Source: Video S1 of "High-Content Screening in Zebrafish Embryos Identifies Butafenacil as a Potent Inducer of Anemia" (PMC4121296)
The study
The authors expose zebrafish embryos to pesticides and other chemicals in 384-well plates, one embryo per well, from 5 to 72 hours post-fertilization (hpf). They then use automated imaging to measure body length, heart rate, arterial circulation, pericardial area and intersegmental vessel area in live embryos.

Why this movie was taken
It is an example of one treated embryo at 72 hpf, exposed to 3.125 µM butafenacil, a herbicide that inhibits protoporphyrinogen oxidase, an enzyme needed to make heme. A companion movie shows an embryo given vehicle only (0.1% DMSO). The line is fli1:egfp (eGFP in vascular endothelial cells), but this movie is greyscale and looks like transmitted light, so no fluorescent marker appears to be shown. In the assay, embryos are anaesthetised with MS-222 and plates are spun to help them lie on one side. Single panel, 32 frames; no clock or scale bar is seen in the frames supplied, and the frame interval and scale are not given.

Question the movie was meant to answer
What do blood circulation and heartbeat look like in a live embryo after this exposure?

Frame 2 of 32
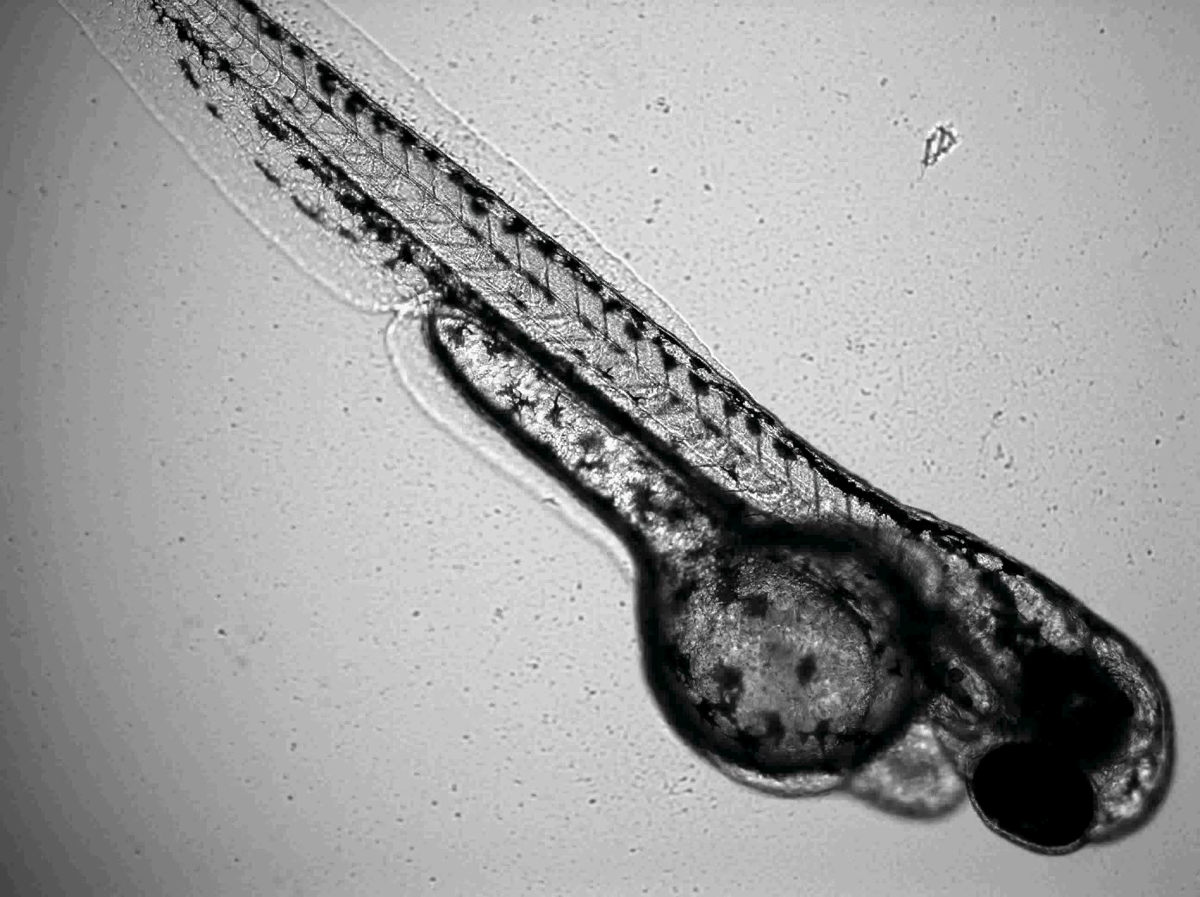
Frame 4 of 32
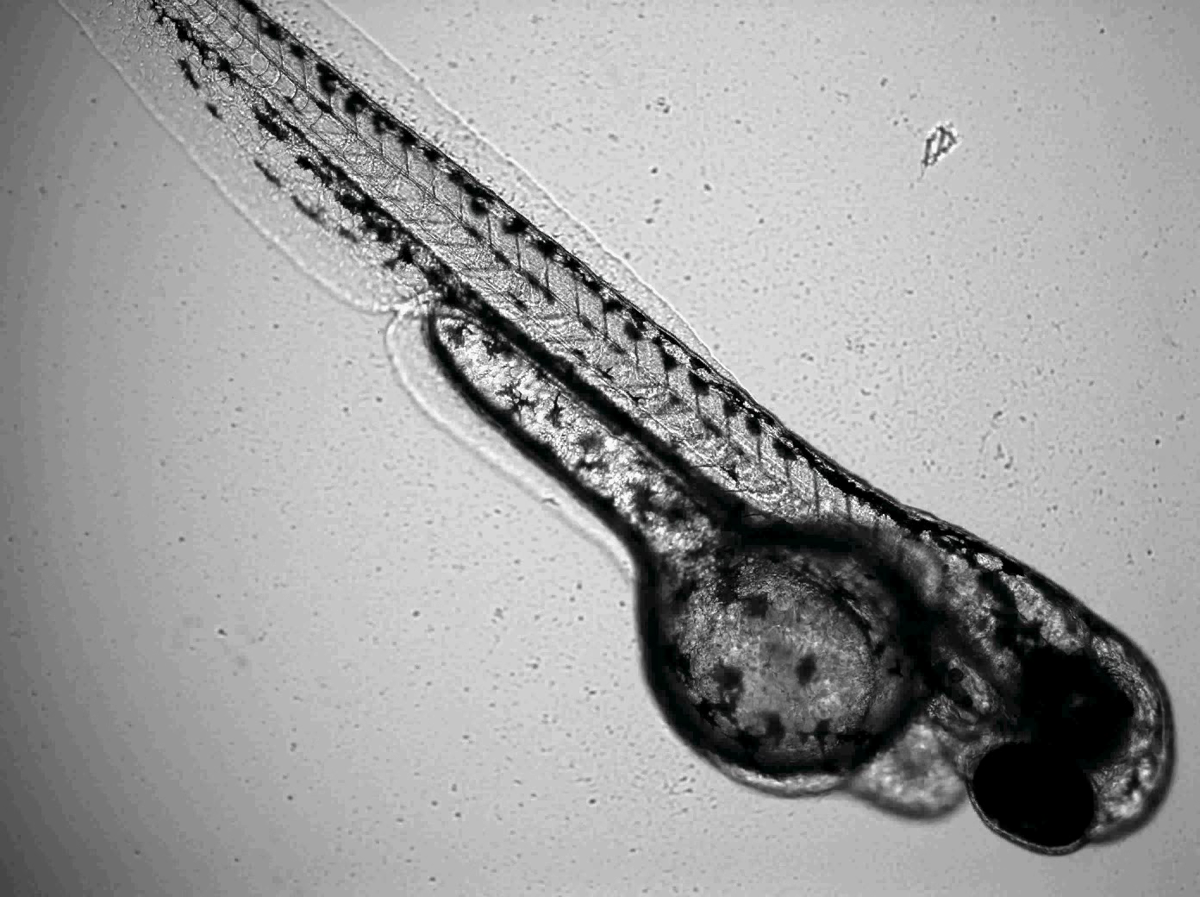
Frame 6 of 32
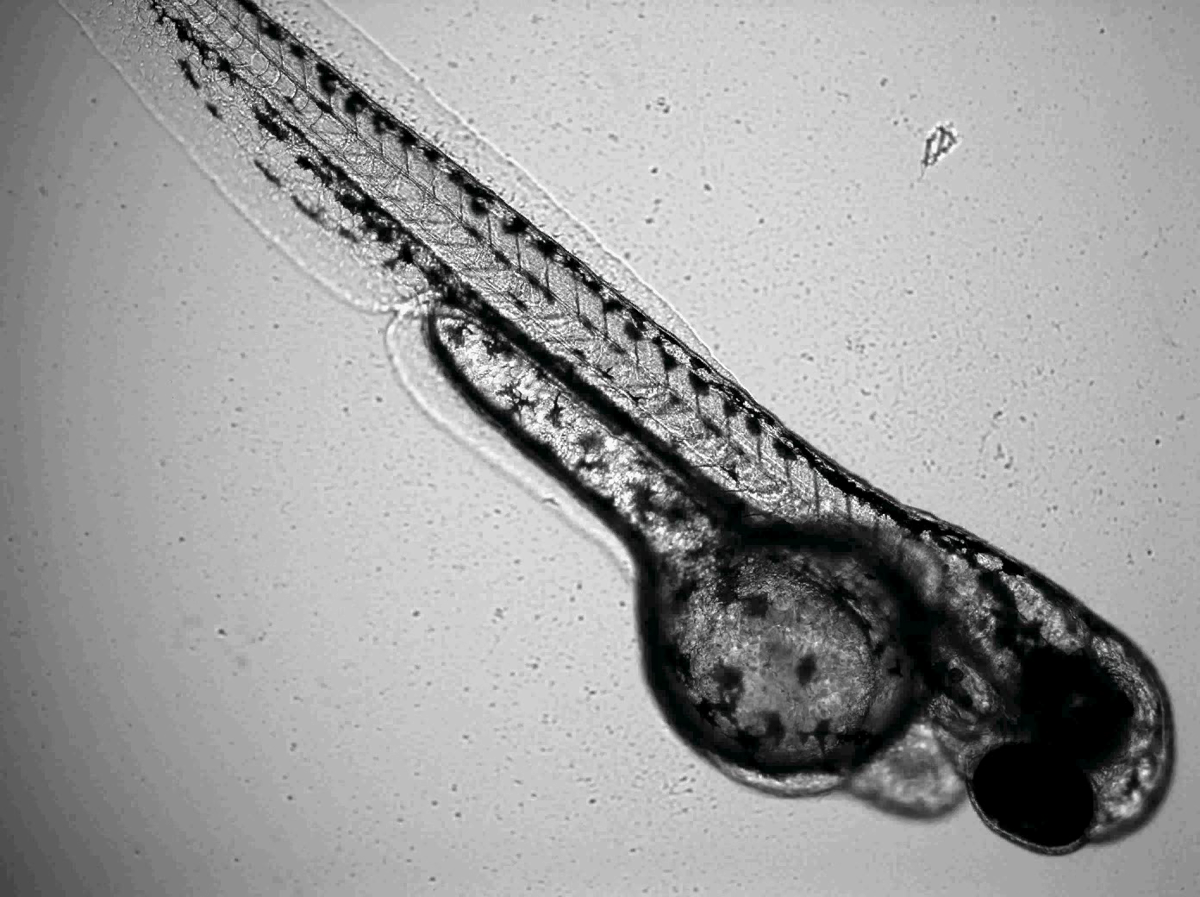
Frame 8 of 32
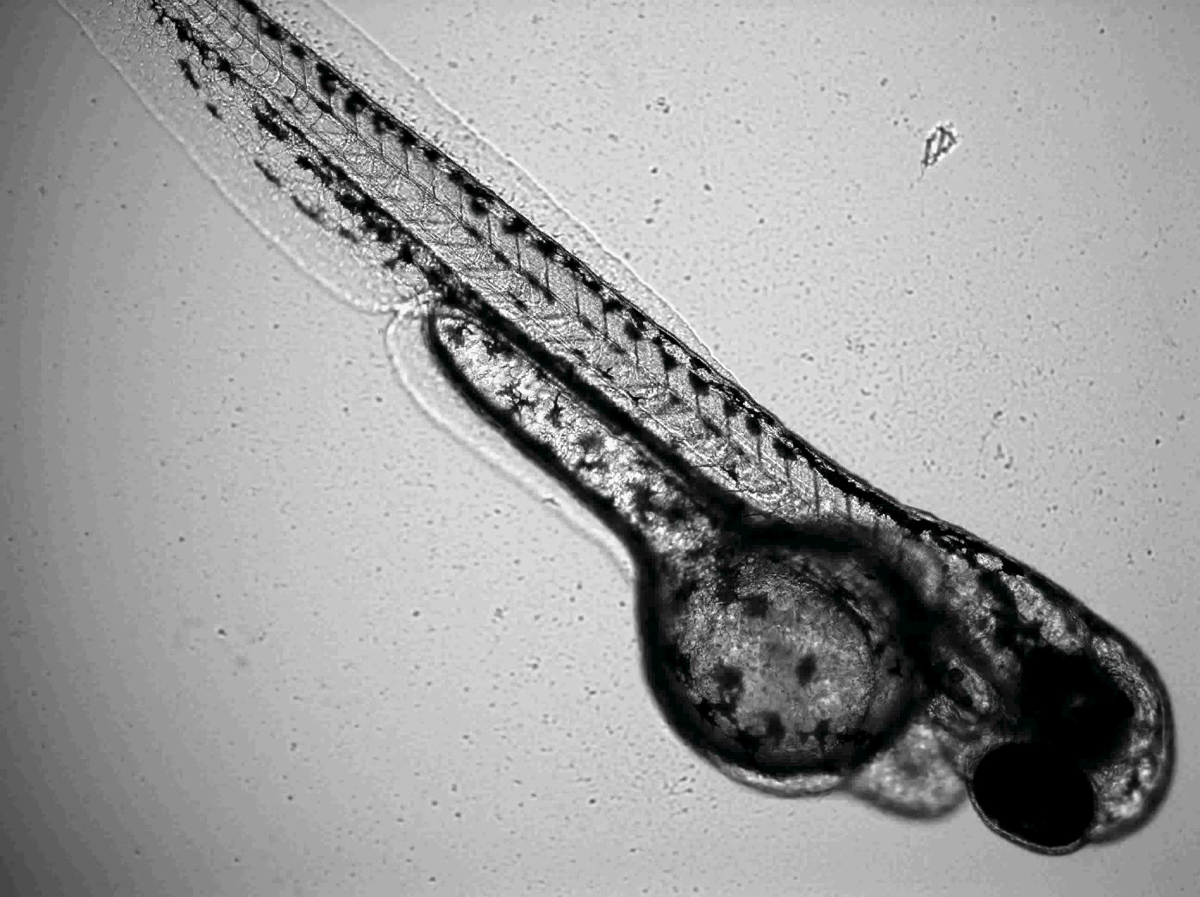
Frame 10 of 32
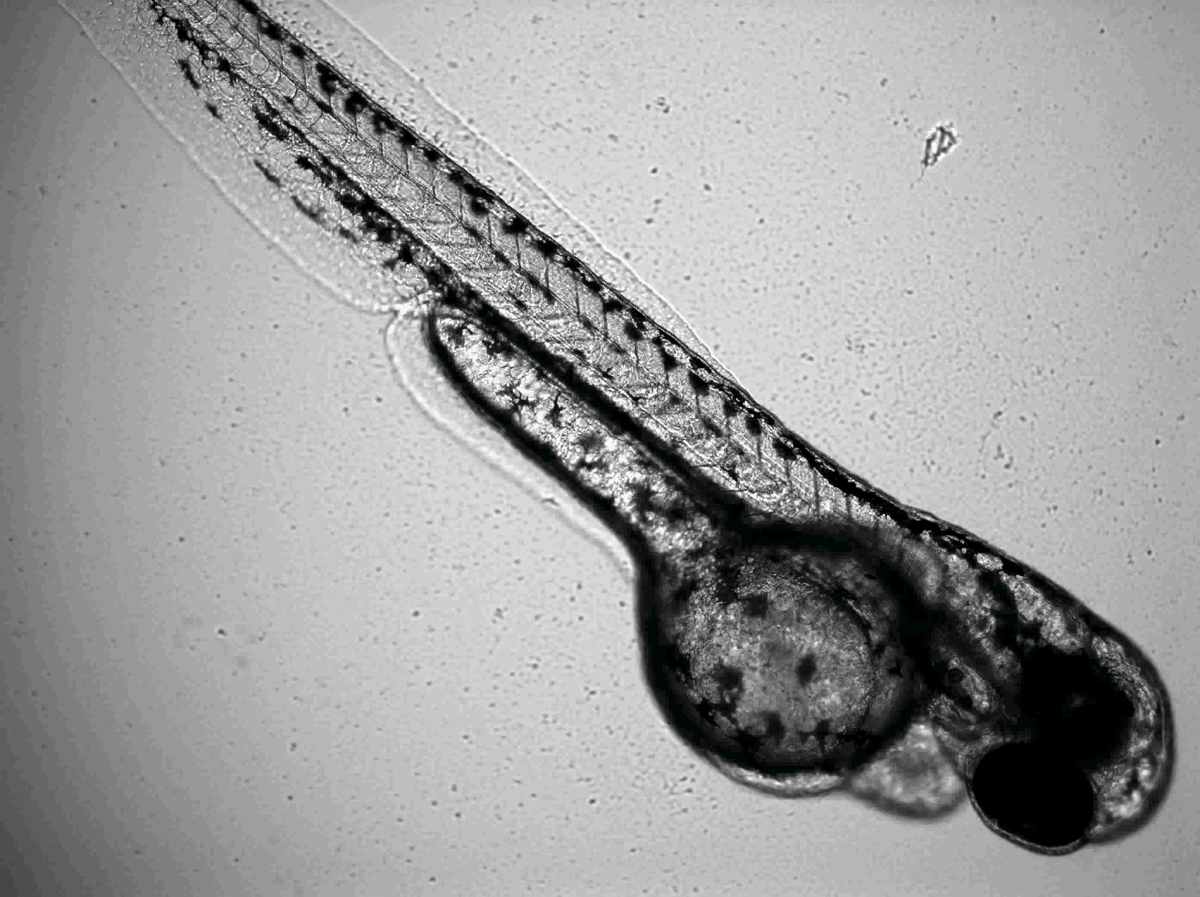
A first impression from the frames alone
A regularly beating heart feeds an aorta with few separate cells, and most thin vessels show none. Seen: the grey chamber shrinks and expands regularly to the end, but only about 10 to 15 separate cells stand out along the tail aorta at the slower phases (frames 10, 14, 18, 22, 30). Only one to three are seen near the dorsal edge of the tail (frames 17, 27), and most intersegmental vessels show no passing cells. By my earlier comparison, the vehicle embryo has about twice as many separable cells per length of trunk and tail vessel, and its dorsal vessel carries roughly ten times as many. If focus is comparable, the deficit is larger in thin vessels than in the aorta. Established: cells partition unevenly where small vessels branch, so thin branches can carry plasma with few cells; zebrafish lacking Alas2 or Alad have little haemoglobin but normal red-cell numbers (PMC10281259). Inference: blocking protoporphyrinogen oxidase may do more than make pale cells, for example by porphyrin phototoxicity, lysis or retention, and low aortic cell content may then starve branches disproportionately. Closed or narrow vessels, weak output and poor focus would look similar.

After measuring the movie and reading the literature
Herbicide-treated fish: steady heart, few blood cells
In one three-day-old zebrafish embryo given a heme-blocking herbicide, the heart beats regularly but the tail aorta carries roughly 2.5 to 4 times fewer moving blood cells than in the one control embryo, and the thin vessels, at least six of which are open, carry very few.

The limits come first. There is one treated and one vehicle movie, no red-cell marker, and the treated fish is rolled. Nothing here can show how embryos vary or why cells are missing.

Within that limit, the observation holds. The heart of the treated embryo beats regularly, every 4.0 frames against 3.0 in vehicle. Its tail aorta shows separate cells at each slow phase, 14-20 at the named frames. The vehicle aorta is a crowded train. Counts in matched segments give a 2.4 to 2.6-fold deficit, which is low because the counter saturates. Moving-signal energy gives 3.4 to 4.3-fold, or 2.5-fold once divided by the energy of a single cell in each fish. I therefore state 2.5 to 4-fold.

Thin vessels look emptier still by count. The dorsal vessel is 5-fold lower in trunk (9-fold without one lodged object) and about 21-fold lower in tail; the intersegmental zone is 11-fold lower. One measurement speaks against a special thin-vessel effect: in the trunk, raw energy falls 3.4-fold in both the dorsal vessel and the aorta. The vehicle fish also differs threefold between its own trunk and tail dorsal vessel. I give the extra thin-vessel deficit only 35%.

Closed vessels are not the general cause. Cells run steadily up or down at 6 of about 16 segment positions: 14 linked triplets, against 0.45 by chance. Paleness is not fully excluded in the aorta, because isolated treated cells there carry less energy. It does not explain the dorsal vessel, where vehicle remains far richer after its contrast is cut to 0.6. Weaker output may contribute; flow speed could not be compared, because vehicle linking is little better than shuffled.

The paper reports the main fact. It cites this video for visibly decreased circulation and infers blocked red-cell production. 'Completely abolished' overstates it: Fig 3B shows about half the vehicle index and cells flow here. Fig 3C shows no significant change in intersegmental area. The paper counts no cells and does not compare vessel classes.

The nearest vessel precedent is low-hematocrit gata1 morphants, with unchanged heart rate and aortic flow but narrower intersegmental vessels (PMC10721208). What remains is a contrast with alas2 and alad mutants, which have normal cell numbers at 36 hpf (PMC10281259). Age, enzyme step or porphyrin damage could explain it; all are untested. Counting gata1:dsRed cells by vessel in several embryos, at 36 and 72 hpf and in light and dark, would decide.

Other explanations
1. Ordinary variation between embryos or vessel segments explains the extra thin-vessel deficit (40% for that part). For: n = 1 each; threefold trunk-tail difference inside the vehicle fish. Against: deficits appear in both segments and both thin-vessel classes by count.
2. Weaker output or slower flow keeps cells out of branches (25%, may coexist). For: longer beat period, 4 against 3 frames. Dorsal-vessel step speed cannot decide: 8 treated tracks at 5.75 px per frame, but vehicle linking is little above shuffled (60 against 26 trunk, 611 against 553 tail). Against: regular beat; mean heart rate at this dose is not significantly changed in the paper (Fig 3A); low output alone need not dilute the aorta.
3. Paleness, focus or the rolled pose hides cells (20% as main cause in the aorta, 10% in thin vessels). For: dimmer isolated aortic cells, both eyes visible. Against: sharp cells in both midline vessels; contrast-reduced vehicle dorsal vessel still far richer.
4. Closed or missing thin vessels (10% as general cause). For: about 10 of 16 positions have no track. Against: 6 sites perfused; eGFP intersegmental vessel area not significantly changed at 3.125 µM (Fig 3C).
5. Normal numbers of hemoglobin-poor cells, as in alas2/alad mutants (10%). Against: discrete visible cells are fewer.

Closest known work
PMC4121296 (source, opened): nearest for the main fact; same movie, decreased circulation and lost hemoglobin. Left over: cell counts by vessel class and proof that at least 6 thin vessels are perfused.
PMC10721208 (opened): nearest for the vessel pattern. Across 15 gata1 and control morphants at 53-57 hpf, low hematocrit went with narrower intersegmental vessels, while heart rate and estimated aortic flow did not change. Modelled intersegmental flow without cells falls 9-15%, or 61-70% with narrowing. Differs: gene knockdown, earlier age, flow and diameter rather than cell share.
PMC10281259 (passages): alas2/alad mutants lack hemoglobin with normal circulating cell number at 36 hpf. Differs: other enzymes, earlier age, no number deficit.
PMC8508994 (passages): review naming zebrafish heme-pathway and porphyria models; a lead only.
PMC3197495 (search result only): a chemical killing erythrocytes in zebrafish embryos.

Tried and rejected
A firm 'fourfold' aortic deficit: narrowed to 2.5-4 because cell-normalised energy gives 2.5-2.6. A firm extra thin-vessel deficit: raw trunk energy gives 3.4-fold in both vessels. Slower dorsal-vessel flow in treated: vehicle linking is little above shuffle. Cell-shape difference: dropped, dorsal-vessel cells look similarly elongated. Treated frame 16: noise. Vehicle intersegmental tracks: uninformative (249 against 209 shuffled). Searches for zebrafish PPO-inhibitor or porphyria phototoxicity work gave nothing beyond the source.

